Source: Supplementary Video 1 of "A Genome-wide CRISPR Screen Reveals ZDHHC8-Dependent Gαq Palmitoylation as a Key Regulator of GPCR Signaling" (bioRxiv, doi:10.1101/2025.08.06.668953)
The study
The authors make stable Drosophila S2R+ cell lines expressing a tagged Gαq-coupled receptor, either the adipokinetic hormone receptor (AkhR) or the Capa receptor (CapaR), and look for genes that regulate this signalling.

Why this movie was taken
It is part of the basic description of the receptor lines. Cells in a chambered slide are loaded with the calcium dye Fluo-4 AM (brighter when cytosolic calcium rises) and given the peptide for their receptor: synthetic AKH (10 µg/mL) for AkhR or Capa-1 for CapaR. The file shows one field, with no labels, and does not say which line is filmed; AkhR with AKH is likely but not certain. Intensity is in false colour, apparently dark blue for low through cyan and yellow to red and white for high; no colour key is given. The methods state one image every 1–2 s; no clock or scale bar is printed. The frame of peptide addition is not marked; the methods say imaging began immediately after addition, but a baseline is also mentioned.

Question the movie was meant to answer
Does the Fluo-4 signal change in these cells around peptide addition, and if so when, in which cells and for how long?

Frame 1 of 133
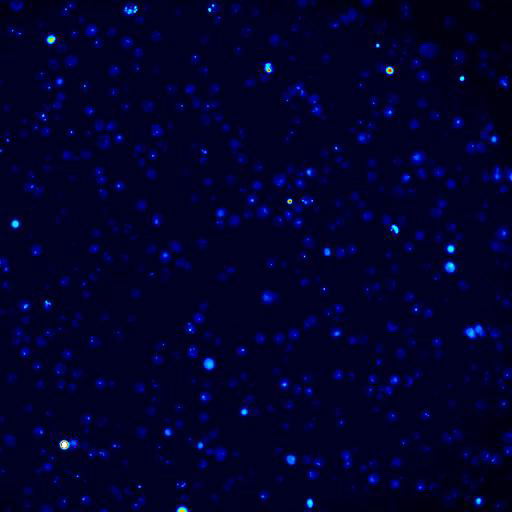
These S2R+ cells, a Drosophila line of embryonic, blood-cell-like origin, carry an added Gαq-coupled receptor, probably AkhR, which in the fly's fat body drives release of stored energy. From other work, peptide binding lets the receptor activate Gαq, which switches on phospholipase Cβ. The IP3 this makes opens IP3 receptors on the endoplasmic reticulum, and calcium pours into the cytosol; store emptying then opens Orai channels through STIM, while SERCA and plasma-membrane pumps restore the resting level. Fluo-4 reports the cytosolic calcium, so the experiment asks whether the peptide drives this chain, in how many cells and for how long.

At this moment most of the cells appear to be at rest: several hundred scattered, rounded cells give only weak Fluo-4 signal, as expected when pumps hold cytosolic calcium near 100 nM. A small minority are much brighter, a few near the top of the scale. These may be damaged cells that can no longer exclude calcium, heavily loaded cells, or cells already signalling; one frame cannot separate these. Small bright points inside many dim cells are probably dye trapped in organelles rather than local calcium release. Fluo-4 is not ratiometric, so each cell must be judged against its own later signal. Nothing here shows whether peptide is already present.

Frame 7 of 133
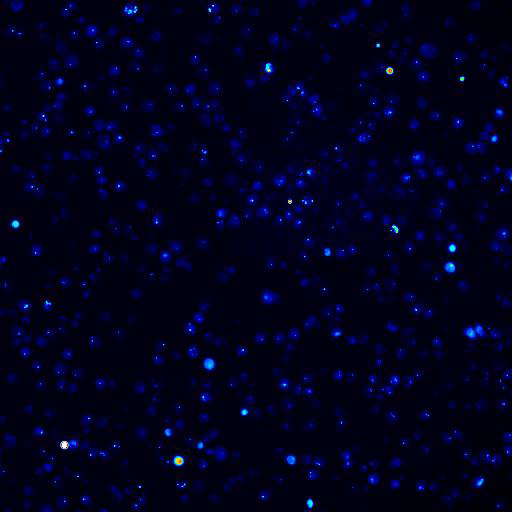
The attached cells are still at rest: over six intervals, about 6-12 s if the stated rate holds, the several hundred dim cells keep their low Fluo-4 signal, and no group of them brightens. Either the peptide has not reached these cells, or the receptor-to-IP3 steps have not yet released enough calcium to detect.

The bright minority also stays bright in place, which weakens the idea that they are in brief calcium transients and fits damaged or heavily loaded cells better. The new bright cell near the lower edge is not a responder: it was already bright at the border and drifted inward. Another bright cell left past the upper border, and a fainter one near one side moved the same way. These are probably unattached cells carried by flow in the medium, perhaps stirred by pipetting, though that does not date the peptide addition. The organelle-like points sharpen and fade together across the field, so this flicker is focus or compression, not calcium puffs.

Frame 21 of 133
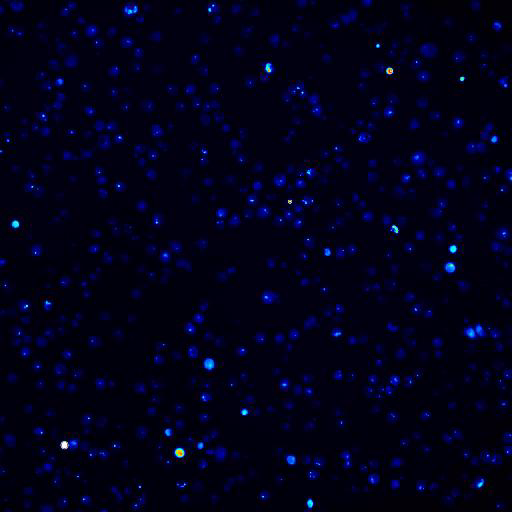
The attached S2R+ cells are still at rest, and neither single cells nor groups brighten in a sustained way over these 14 intervals (roughly 14-28 s). There is also no sign of spontaneous calcium spiking, so any resting activity of the added receptor is too weak to empty the stores detectably, and SERCA and the plasma-membrane pumps are probably keeping pace with leak. In other cells, Gαq-coupled receptors usually raise calcium within seconds of binding a saturating agonist. This longer quiet period therefore makes it more likely that effective peptide has not yet reached these cells, though a slow or absent response remains possible.

The cell that appears near the upper corner is not a responder: it travelled there from lower along the same side at similar brightness. A strongly bright cell in the lower part shifts back and forth by about its own width, so it is probably loosely attached and still moved by the medium. The other bright cells stay bright, again unlike brief transients.

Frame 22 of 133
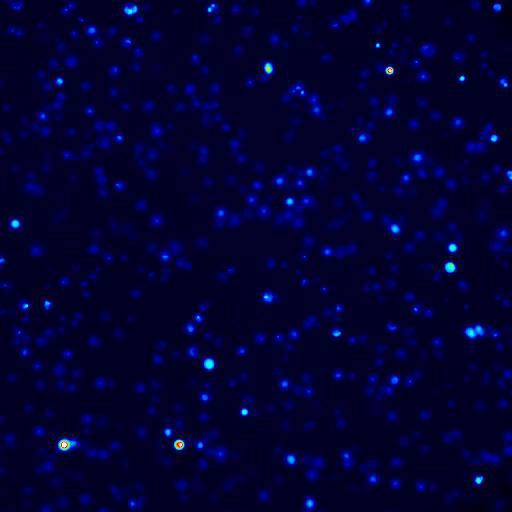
The attached cells still show no convincing calcium response. In a single interval, about 1-2 s, many cells look slightly brighter, but the cell-free medium brightens too, and the organelle-like points blur out across the whole field at once. IP3-driven release would raise Fluo-4 inside responding cells against unchanged medium, usually by different amounts and with different delays. This shared step is better explained by a change of focus, stray light or video compression, although a small calcium rise hidden beneath it cannot be excluded.

The already bright cells read somewhat higher with the rest, so they are not new responders. The loosely attached bright cell in the lower part moves by about its own width again, and the drifting cell near the upper corner continues toward the border, so the medium is still moving. Adding peptide could disturb both fluid and focus like this, but that is a guess. Cells that keep brightening against the medium in later frames would support it.

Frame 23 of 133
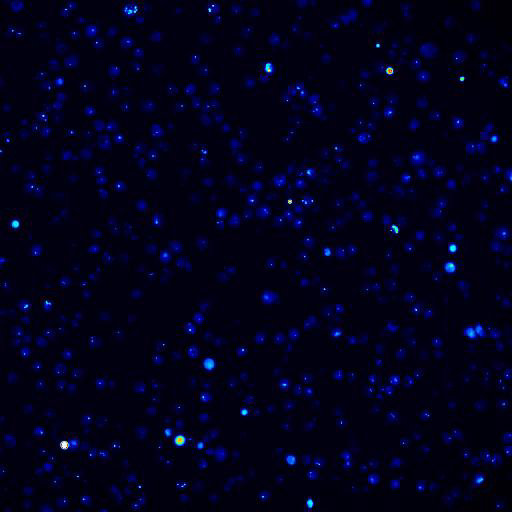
The attached S2R+ cells are still at rest, and the slight brightening of the last interval did not last. Within about 1-2 s most cell bodies and the cell-free medium dim together, while the organelle-like points sharpen again across the whole field. That argues against IP3-driven release: cytosolic calcium normally takes seconds or more to be cleared by SERCA and the plasma-membrane pumps, and Fluo-4 in the medium would not follow it. The step was therefore most likely focus or video compression, and it gives no evidence that peptide reached the cells.

The few cells that now look more intense, including one in the central cluster, were already bright and have mainly become more sharply defined, so they are not convincing responders. The loosely attached bright cell in the lower part has shifted again, and the drifting cell near the upper corner is no longer visible, probably carried out of view. The medium is apparently still moving.

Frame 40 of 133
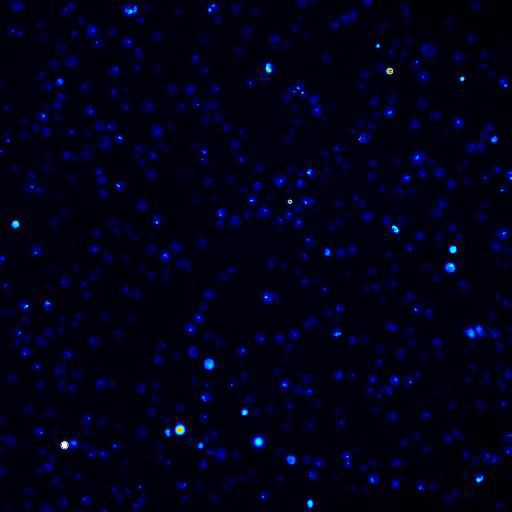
The attached S2R+ cells remain at rest through another 17 intervals, about 17-34 s: neither the dim cells nor any neighbouring group shows a sustained Fluo-4 rise. The quiet period now totals roughly 40-80 s, long for a Gαq response to saturating peptide; in cultured fly fat body, cells answer added AKH within several seconds (PMC11696257). This favours a recorded baseline before effective peptide arrives, although a slow or absent response is still possible.

One bright, smooth, round cell appears in the lower part within the last three intervals, where no cell was evident before. IP3-driven release can raise calcium that quickly, but this cell first shows as a blurred, fainter disc and then moves by about two cell widths as it sharpens. It is therefore an unattached cell carried in by the medium, not a responder, and its neighbours stay dim.

The loosely attached bright cell still rocks back and forth, so the medium is still moving. The organelle-like points soften across the whole field, suggesting focus or compression rather than calcium leaving those organelles.

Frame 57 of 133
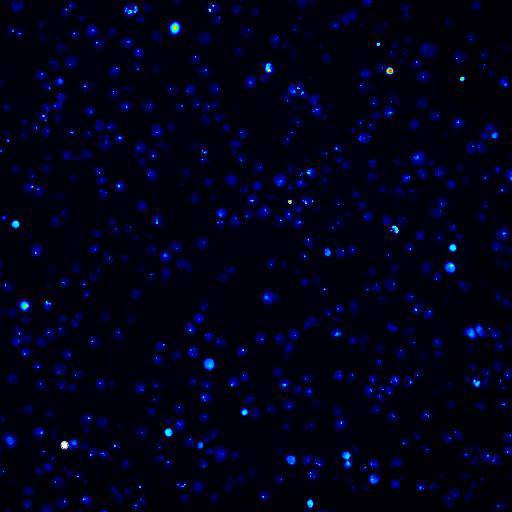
The first attached S2R+ cells now respond. From about the last five intervals, stationary cells brighten in place: one near one side rises from moderate to strongly bright, the former neighbour of the loosely attached cell climbs gradually, and one of a pair near the lower edge brightens in the last three intervals. Many more cells rise faintly, so by the end roughly a fifth of the several hundred cells are above their own resting level while the medium stays dark; this is neither focus nor a field-wide step. Staggered, cell-by-cell onset fits IP3-driven store release, with delays probably set by receptor level and local peptide dose, though spontaneous rises remain possible.

The flow strengthens just before these rises. The loosely attached bright cell detaches and crosses most of the field within about six intervals (6-12 s), another bright cell creeps the same way, and the smooth round cell speeds up, blurs and disappears, confirming it was a drifter. About one cell in five has risen on the side the drifters come from, against one in ten on the far side. That is what peptide carried in by the flow would do, but the difference is modest and the flow itself could also stimulate cells.

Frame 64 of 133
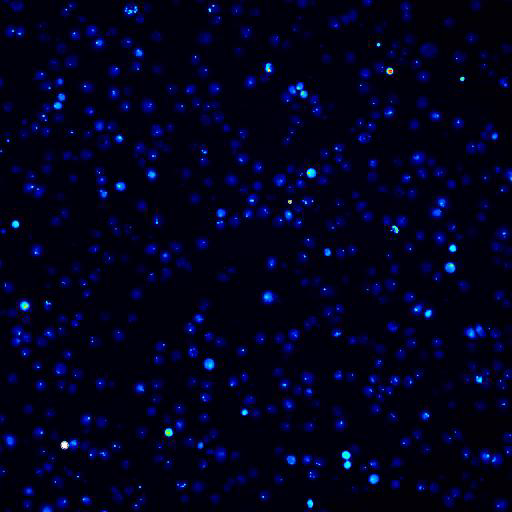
The S2R+ cells are now entering a widespread calcium response. Recruitment accelerates through these seven intervals (about 7-14 s), from roughly a fifth of the cells at the start to about half at the end, in stationary cells all over the field while the medium stays dark. A central cell that had shown mainly one bright point fills with Fluo-4 signal across its whole body, so calcium is rising through the cytosol, as expected from IP3-driven store release. Store-operated entry may be adding to it, but this movie cannot separate the two.

So many cells starting within seconds of each other after a long quiet period makes independent spontaneous rises unlikely. Effective peptide has probably just reached the cells. The side facing the incoming flow is still ahead, but only slightly, so there is no sharp front; the flow itself could also stimulate them, and no peptide-free control is shown. Some pairs and a trio rise together beside dim neighbours, perhaps sister cells with similar receptor levels. Most of the rises are still weak, and about half of the cells have not risen at all. The clear responders are still rising or holding, so clearance by SERCA and plasma-membrane pumps does not yet dominate.

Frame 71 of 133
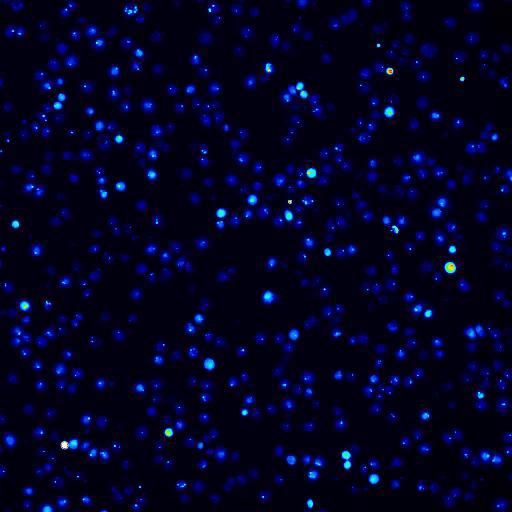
The calcium response is still building and recruiting, and stationary S2R+ cells brighten by very different amounts. About 70% of the cells are now above their resting level, up from about half, although only about one in seven has risen strongly. One large cell near the side gains little for about two intervals, then climbs over the next five (roughly 5-10 s) to the upper half of the scale. Another in the upper part becomes strongly bright over a similar time, and several in the central group fill with signal across their whole bodies. The medium stays dark, so this is not a focus step.

Such staggered, graded rises fit cells reaching the IP3 threshold at different times, probably because receptor level, store content and local peptide dose vary. IP3 receptors, which calcium itself helps to open, could sharpen each rise; continued store-operated entry could prolong it.

No responder falls back clearly, so clearance by pumps is not yet visible, and just under a third of the cells remain near rest. One clumped bright cell creeps steadily, so weak flow or loose attachment persists.

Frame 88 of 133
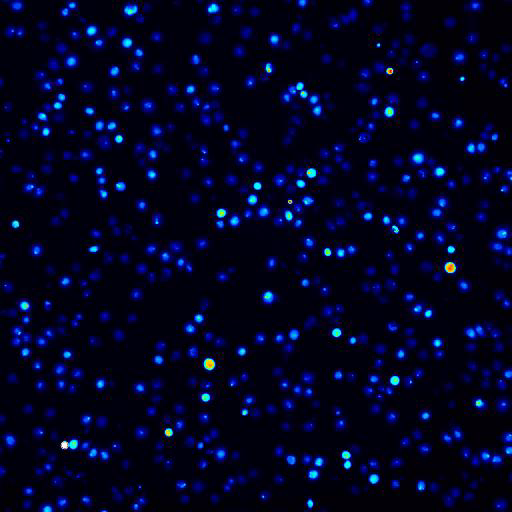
The response now recruits more cells without visible collapse: over 17 intervals (about 17-34 s), new stationary S2R+ cells keep joining, until just over 80% are above their own resting level, while nearly all earlier responders stay high. A cell in the upper part of the side region rises from dim within the first six intervals, and several in the lower half follow around or after the midpoint. Their signal fills the whole body and hides the organelle-like points, again marking a cytosolic rise. Strong responders, about three cells in ten, are scattered among weak ones, so no wave is passing between neighbours, and each cell probably crosses its own IP3 threshold. In intact fat body, by contrast, gap junctions pass AKH-driven calcium waves locally between cells (PMC11696257); these mostly separate cells lack such contacts.

Time courses differ. The large cell near the side reaches a high plateau within about six intervals, whereas one below the centre climbs mainly in the second half. Plateaus this long suggest that calcium supply keeps pace with the pumps, probably through continuing IP3 production and Orai entry, although slow clearance or strong dye buffering could also contribute. Many responses are still weak, but fewer than one cell in five shows none.

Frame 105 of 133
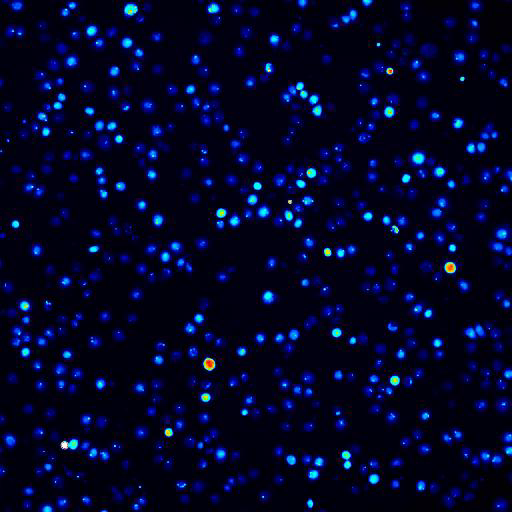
The S2R+ cells are now sustaining their calcium response, and fewer new cells join. Most responders hold or still creep up in Fluo-4 level over these 17 intervals (about 17-34 s), and some have stayed high since the widespread onset roughly 40-80 s ago. Late stationary responders include a cell to one side of the central cluster, which fills with signal from dim, two near it, and a few in the upper part. One of the brightest cells in the lower half still climbs toward the top of the scale.

From other work, release from the endoplasmic reticulum alone gives a transient: in cells with a Gαq-coupled muscarinic receptor, calcium returns to baseline within a few minutes without external calcium, and the plateau needs entry (PMC3716919). The persistence here makes Orai entry more likely, though only calcium-free medium could test that. Late joiners may have fewer receptors or slower IP3 build-up.

A bright cell near one side seems to disappear, but it creeps and then drifts rapidly upward out of view, so it detached rather than cleared its calcium. There is no general recovery. Almost nine cells in ten are now above their resting level, many of them only weakly and with their organelle-like points still visible; about one in ten remains at rest.

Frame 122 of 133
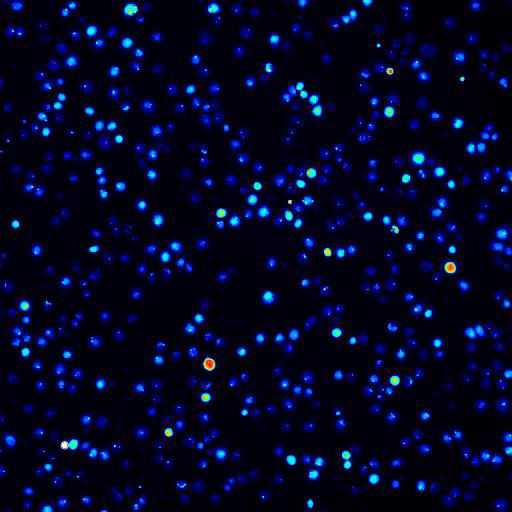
The S2R+ cells have settled into a calcium plateau. Over these 17 intervals (about 17-34 s), almost every responder keeps its Fluo-4 level, including the weakly raised cells and the large cell near the side, and I see no convincing new recruit. One responder in the upper part of the side region dims slightly, but there is no general recovery. The brightest cell in the lower half, which was climbing, now holds near the top of the scale.

Some cells have therefore stayed high for roughly 60-120 s since the widespread onset, without oscillating. This steadiness suggests that calcium supply and removal are nearly balanced, probably with receptor signalling and Orai entry continuing against SERCA and the plasma-membrane pumps. Receptor desensitisation has not visibly ended the response, although impaired clearance could also hold calcium high. Cells that stayed dim remain so, which suggests that low receptor level or poor coupling, rather than mere delay, limits them; poor dye loading could also hide a rise.

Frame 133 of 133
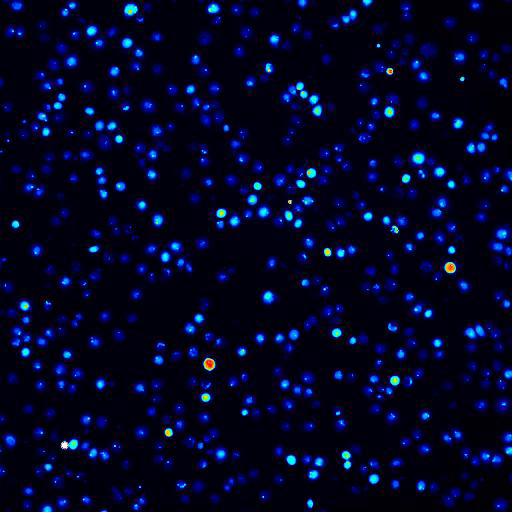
The S2R+ cells end the movie still on their calcium plateau. Over these last 11 intervals (about 11-22 s), responders keep nearly the same Fluo-4 level, whether weak or strong. I see no convincing new recruit and no general recovery. The brightest cell in the lower half and the large cell near the side both hold, so pumps are not winning.

The response therefore begins about 50-110 s into the recording and, by the end, includes almost nine cells in ten, though only about four in ten rise strongly. It has lasted roughly 70-140 s since becoming widespread without ending, so its full duration is unknown. Such persistence fits continued Gαq signalling with Orai entry balancing SERCA and the plasma-membrane pumps, but slow clearance remains possible. The quiet start, followed by recruitment across the whole field, makes peptide the likely trigger. Confirming that would need the addition time, a peptide-free control and cells lacking the added receptor; calcium-free medium would test entry.

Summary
These S2R+ cells carry an added Gαq-coupled receptor, probably AkhR. From other work, peptide binding activates Gαq and phospholipase Cβ, IP3 opens endoplasmic reticulum calcium channels, and store emptying opens Orai entry, while SERCA and plasma-membrane pumps remove calcium. In this movie, attached cells stay at rest through about frame 50 (about 50-100 s at the stated rate). A brief field-wide step at frame 22 also brightens the medium and reverses by frame 23, so it is not a calcium response. Flow in the medium surges at about frame 50, and the first stationary cells rise between frames 52 and 57. Recruitment then spreads over the whole field: about half the cells are above rest by frame 64, just over 80% by frame 88 and almost nine in ten by frame 105. Onsets are staggered: most cells pass half of their rise between frames 58 and 84, a spread of about 26-52 s, and no wave passes between neighbours. From about frame 105 to frame 133 (about 130-260 s) responders hold a plateau without general recovery, which suggests that supply, probably including Orai entry, nearly balances removal.

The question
Yes, Fluo-4 signal rises, but the movie answers the question only partly. Frames 1 and 22 show the quiet period, frame 57 the first responders, frame 64 the widespread onset, and frames 88 and 133 the sustained response. Most cells respond: of about 470 followed from rest, almost nine in ten end above their own baseline, about four in ten strongly, while about one in ten does not change. The response lasts at least 70-140 s after widespread onset; its end is not recorded. Timing relative to peptide cannot be given because addition is unmarked. The long baseline and field-wide recruitment just after the flow surge make peptide the likely trigger. Slower flow earlier in the movie moved loose cells without any response, and cells on the side the flow comes from respond slightly sooner, as carried-in peptide would predict. Without a peptide-free control, however, the stronger flow itself cannot be excluded.

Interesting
First, two cells already moderately bright at rest, one large cell near the side and one in the lower half, become the strongest responders, whereas several equally bright cells barely change. Across all cells, those brighter at rest tend to rise more, as expected if they hold more dye. The first two are therefore probably living cells with more dye or higher resting calcium, and the unresponsive ones damaged, since only one of those sits at the top of the display scale throughout. I am moderately sure; a ratiometric dye with a viability stain would test this.

Second, a supposedly stable line responds in nearly every cell but very unevenly in size and timing, even between neighbours. Receptor level, coupling or dye loading could differ. The variation is clear, its cause is not. Staining the tagged receptor in the same cells, then adding ionophore to find each cell's maximum, would separate these.

Third, responders climb, often over 20 intervals or more, straight to a plateau with no early peak, oscillation or visible desensitisation. In cultured fat body AKH instead drives oscillations, also without loss of activity for up to 4 h (PMC11696257), so lasting receptor signalling is plausible and the missing oscillation may belong to this cell line. In that tissue, loss of SERCA also holds calcium high, so weak clearance, or dye buffering, remains possible here. The plateau is clear within this recording. Calcium-free medium, Stim or Orai knockdown, and peptide washout would test it.

